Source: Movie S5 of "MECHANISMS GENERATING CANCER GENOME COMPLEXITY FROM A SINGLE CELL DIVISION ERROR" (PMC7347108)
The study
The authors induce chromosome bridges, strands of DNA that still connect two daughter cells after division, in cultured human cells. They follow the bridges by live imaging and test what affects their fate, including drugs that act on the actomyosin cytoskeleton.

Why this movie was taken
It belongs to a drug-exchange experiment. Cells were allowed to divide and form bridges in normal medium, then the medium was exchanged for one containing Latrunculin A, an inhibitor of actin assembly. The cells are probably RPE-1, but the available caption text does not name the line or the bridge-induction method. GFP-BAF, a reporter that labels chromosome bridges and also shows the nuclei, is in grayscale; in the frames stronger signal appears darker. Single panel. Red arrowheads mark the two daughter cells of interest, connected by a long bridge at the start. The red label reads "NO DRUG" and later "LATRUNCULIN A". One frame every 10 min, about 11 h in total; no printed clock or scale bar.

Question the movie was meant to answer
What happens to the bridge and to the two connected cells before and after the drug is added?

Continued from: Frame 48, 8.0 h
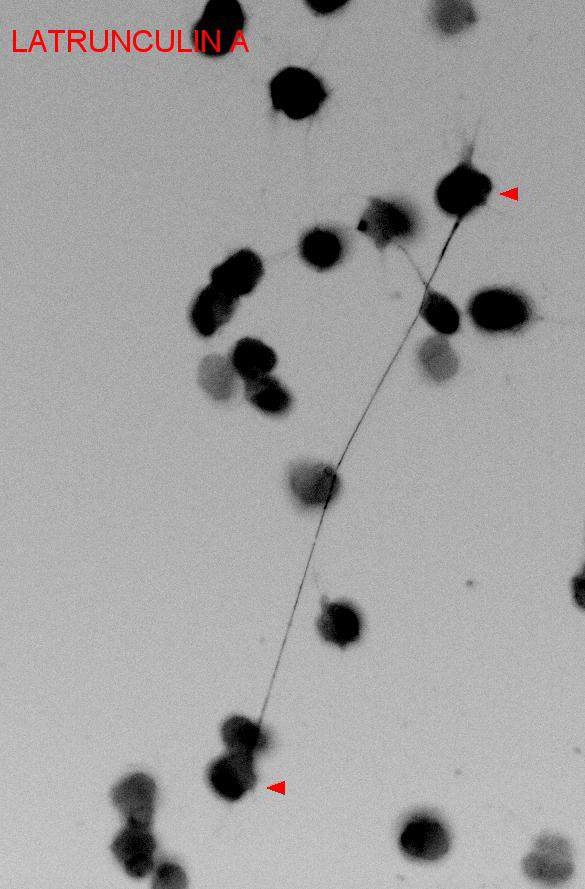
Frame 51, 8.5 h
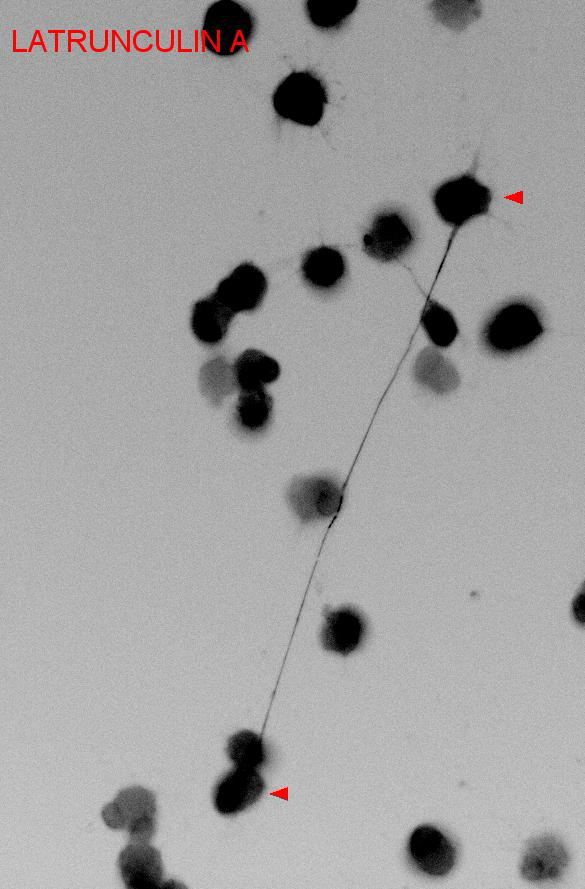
Without actin, the daughters hold their separation to within about 1% and the bridge stays continuous, so the pull between them still seems to be only passive. What changes is the bridge's path. From 8.3 h a shallow bend appears below the small neighbour, along a stretch that was nearly straight at 8.1 h. Lower down, the thread crosses toward the edge of the mid-way neighbour, and its BAF-rich stretch there is slightly kinked by 8.5 h. Sideways contacts probably hold the chromatin here, under too little tension to straighten it; a fine unseen tether or substrate sticking could do the same.

The small neighbour's larger partner backs away again by 8.1 h, toward the side where it has its own far-side thread. Its approach at 8.0 h was therefore reversible rocking, not directed return. The neighbour with the BAF-dense body rounds up, keeping that body at its edge. Beside the lower daughter, one of the round, rimmed bodies of the undivided post-mitotic cell bulges out by 8.5 h, as if a nucleus were pushing out a weakened cortex.

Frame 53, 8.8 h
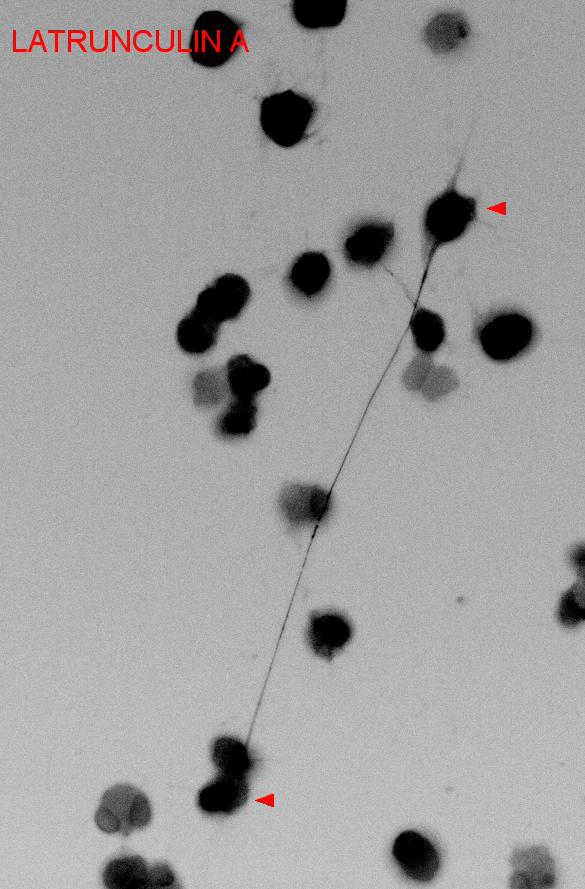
Without actin, the upper daughter slips toward its sister again, and the bridge stays continuous. The nuclei come about 2% closer over the interval, mostly in its first step, while the lower daughter moves almost only with the shared drift. The upper cell stretches along the bridge axis and its far-side thread draws into a longer taper, as expected of a soft cell pulled between two passive tethers. BAF widens again into a cone at the upper end, as before.

The bridge bends more at the small neighbour at 8.6 h, then partly straightens. The kink beside the mid-way neighbour also eases, so that sideways hold was weak. BAF looks patchy just below it at 8.6 h, but the thread stays aligned without recoil, arguing against a break.

The pale cell under the small neighbour becomes two-lobed, without distinct BAF masses to suggest division. Beside the lower daughter, the undivided post-mitotic cell still holds both of its rimmed round bodies, probably two nuclei, as it parts from the darker cell beneath it, leaving a fine strand. Those two were separate cells long before its mitosis, so this is neighbours separating, not cytokinesis.

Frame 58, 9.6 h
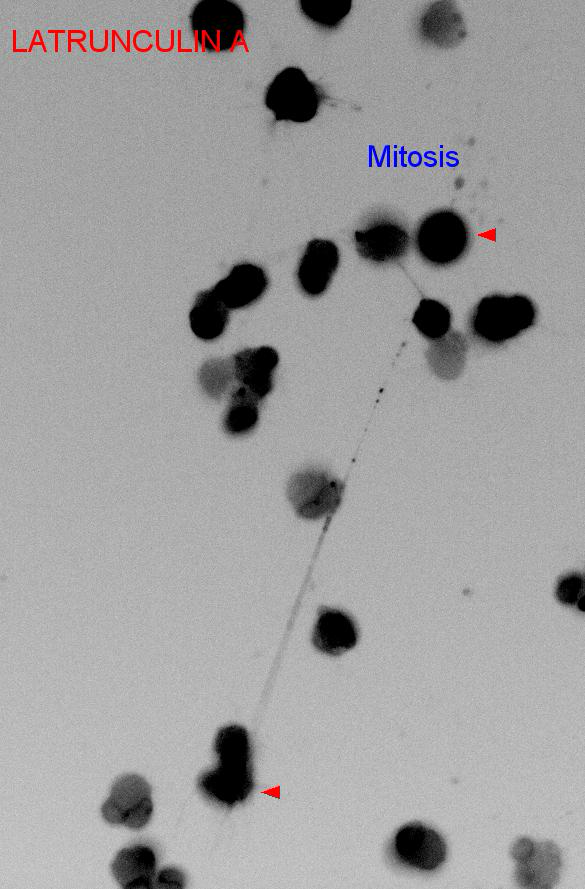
The upper end of the bridge loses its BAF as the upper daughter enters mitosis, a state the authors' label marks from 9.3 h. Until 9.1 h the daughter keeps slipping toward its sister, with BAF continuous up to the cell. At 9.3 h only a short stub remains, with a gap before the still-straight thread. By 9.5 h the stub is gone, the daughter is a smooth sphere and its far-side thread has broken into beads. By 9.6 h the loss has spread down toward the mid-way neighbour, leaving scattered beads on the old line.

BAF is known to be phosphorylated at mitotic entry and to leave chromatin (PMC7438335), so the gap alone does not prove a DNA break. The mechanics also argue against one: the nuclei come about 6% closer over the interval, the fastest approach since the cells rounded up, and the daughter moves toward its sister rather than back toward its far-side threads. Mitotic loss of adhesion probably lets a bridge still under tension draw it in, although rounding alone could contribute.

Below the mid-way neighbour the bridge blurs but keeps its line and does not spring back to the lower daughter. The other thread still ends on the small neighbour, so it was attached to that cell rather than to the bridge.

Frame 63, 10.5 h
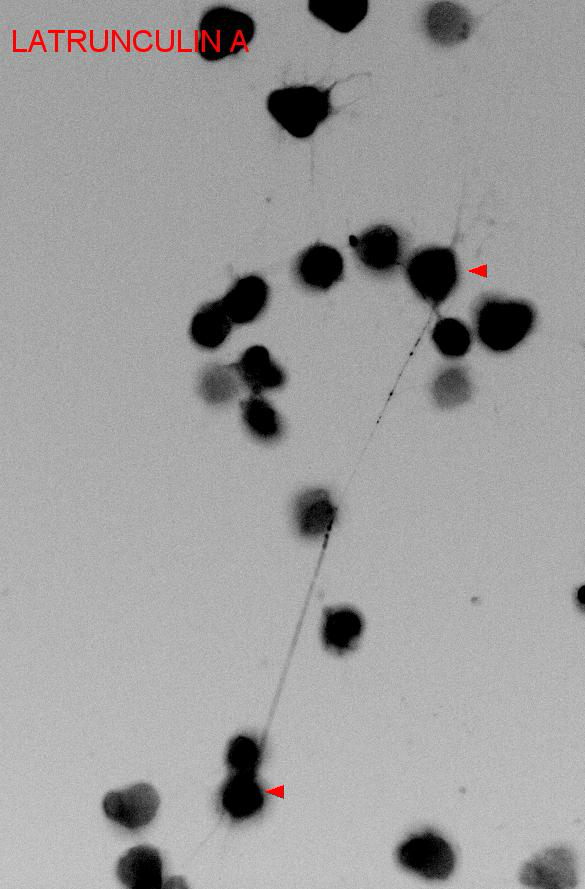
The upper daughter leaves mitosis without visibly dividing, and its bridge link reappears, so the 9.6 h loss is best read as BAF leaving DNA rather than a break. BAF fades to isolated beads by 9.8 h and on the upper bridge falls to about a tenth of its earlier level at 10.0 h, while the half nearer the non-mitotic sister stays labelled, though out of focus. Mitotic kinase activity probably spread partway along a shared envelope tube. By 10.0 h the upper cell shows a dense BAF mass with a paler rim, as expected when BAF is dephosphorylated and rebinds chromatin at mitotic exit (PMC7438335). BAF then relabels the bridge along its old path from 10.2 h, reaching the cell's pointed end by 10.5 h; rejoining of cut DNA is less likely, though crossing threads leave some doubt.

The far-side thread also returns, so it had probably thinned rather than broken. The nuclei come about 5% closer, mostly after 10.2 h, as the upper cell tapers toward the bridge. The lower daughter stays in place, still touching its rounded neighbour.

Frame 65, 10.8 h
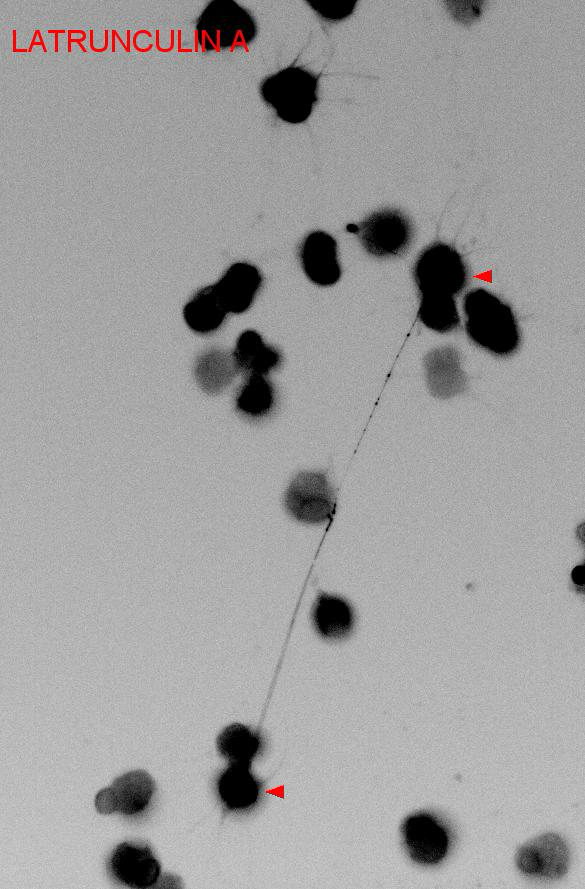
Without actin, the bridge still links the two daughters. BAF continues to return after the upper daughter's mitosis: the faint gap above the mid-way neighbour at 10.5 h fills in, leaving a beaded thread along the old path. This strengthens the reading that BAF left the DNA and came back.

The upper daughter swings toward the small neighbour, and from 10.7 h they press together. This two-part outline is contact between two existing cells, not cytokinesis. It also hides the bridge's last stretch, so its attachment there is now inferred. Several fine far-side threads fan from the daughter, probably passive tethers. The nuclei stay within about 1% of their separation. The lower daughter likewise has a waisted outline only because a rounded neighbour still presses against it.

The BAF-rich stretch beside the mid-way neighbour becomes kinked, probably from low tension or side contact.

Ten hours of survival fits a need for actin-based force to break bridges, but the short drug-free period cannot prove it.

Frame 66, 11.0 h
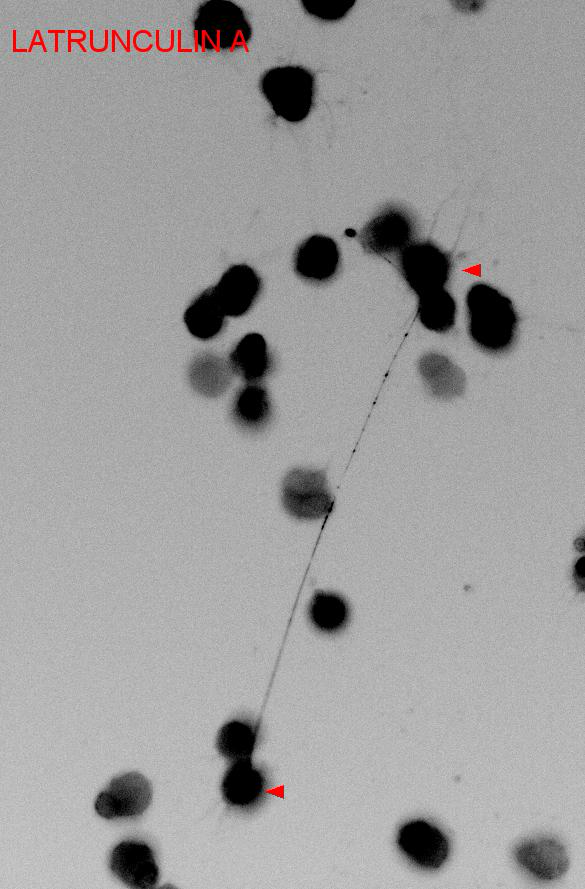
Without actin, the bridge still links the two daughters at 11.0 h, and its load changes only locally. The kink beside the mid-way neighbour straightens within this interval, and the beads above it stay in line. The kink was therefore temporary slack or a weak side contact, and the thread can still carry some tension.

The upper daughter swings sideways, away from its far-side threads' attachment, until it touches the neighbour that carries the BAF-dense body, while staying pressed against the small neighbour. The nuclei come only about 1% closer, so this is probably pivoting on passive tethers rather than crawling. The swing exposes a thread running from that neighbour down past the daughter to where the bridge meets the small neighbour. With two threads converging there, the bridge's last connection to the daughter remains inferred.

Nearby, a bean-shaped cell rounds up, as does a cell near the top, whose threads fade, probably through reshaping or early mitotic rounding.

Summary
A chromatin bridge joins two daughter nuclei, and GFP-BAF marks its DNA and associated envelope. Before the drug, spread cells stretch it by about 7% more without breaking it. Latrunculin A arrives by 0.8 h, and by 1.0–1.2 h nearly every cell has lost its spread shape and rounded up, as expected when actin support fails. The daughters do not spring together. Retraction fibres and side contacts probably hold them, so the bridge stays fairly straight under passive tension. From 1.7 to 8.8 h the upper daughter rocks and slips in steps of a few percent while the lower one, with a rounded neighbour against it, hardly moves. The upper daughter then enters mitosis (labelled from 9.3 h). BAF leaves its end of the bridge, falling to about a tenth there by 10.0 h, and returns along the same path from 10.2 h. The cell does not divide; the authors' caption attributes this to cytokinesis failure. By 11.0 h the nuclei are nearly one-fifth closer than at the start, with about two-thirds of that approach after 8.5 h.

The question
Largely answered for this pair. Before the drug (0.0–0.7 h), the bridge lengthens and remains continuous between spread cells. After Latrunculin A, the cells round up, stop pulling apart and drift closer, while the bridge appears continuous at 2.5, 5.4 and 8.5 h. The 9.3–10.0 h gap coincides with mitosis; relabelling along the old path, and the upper cell moving toward its sister meanwhile, favour BAF loss over breakage. At 11.0 h the bridge persists, but touching cells and a crossing thread hide its upper attachment. In the same paper's drug-free movies, long bridges break between crawling cells within about 3 h of filming (Movie S3) or of division (Movie S1), whereas a short bridge between confined cells is still present about 14 h after it is first seen (Movie S2). Survival here therefore fits a need for actin-based pulling and stretching, but one bridge without a matched untreated pair cannot prove it.

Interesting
1. At 9.8–10.0 h, BAF nearly vanishes from the mitotic daughter's half of the bridge but remains on the other half. The loss spreads from the mitotic cell over about half an hour and stops near the middle. Mitotic signals may spread only partway along a shared envelope tube; in Movie S2 too, label stays on the sister's side when one cell enters mitosis. The asymmetry is clear; its cause is uncertain. Test: image a DNA dye, a lamin or membrane marker and a CDK1 sensor together.

2. The bridge stays nearly straight for hours after actin loss, and the upper cell moves fastest toward its sister on entering mitosis. Passive tethers, or the bridge's own elasticity, may maintain tension. I am fairly confident of some tension, less so of its source. Test: laser-cut the bridge or the far-side fibres and measure recoil, with and without microtubule depolymerisation.

3. Another thread loses its far part at 2.0–2.4 h as its bead is pulled up against a cell, where a bead-like body stays tethered to the end. Some threads may fail without intact actin, perhaps through residual tension, although it may have detached or lacked DNA. Confidence is low. Test: label DNA and membrane and score the fate of many threads.

4. At least two unmarked cells go through mitosis in the drug (1.7 h and 5.4–5.9 h), separate their BAF-marked chromatin into two masses and then stay single. Spindles evidently work while cleavage fails. Test: add a membrane marker and count nuclei per cell.

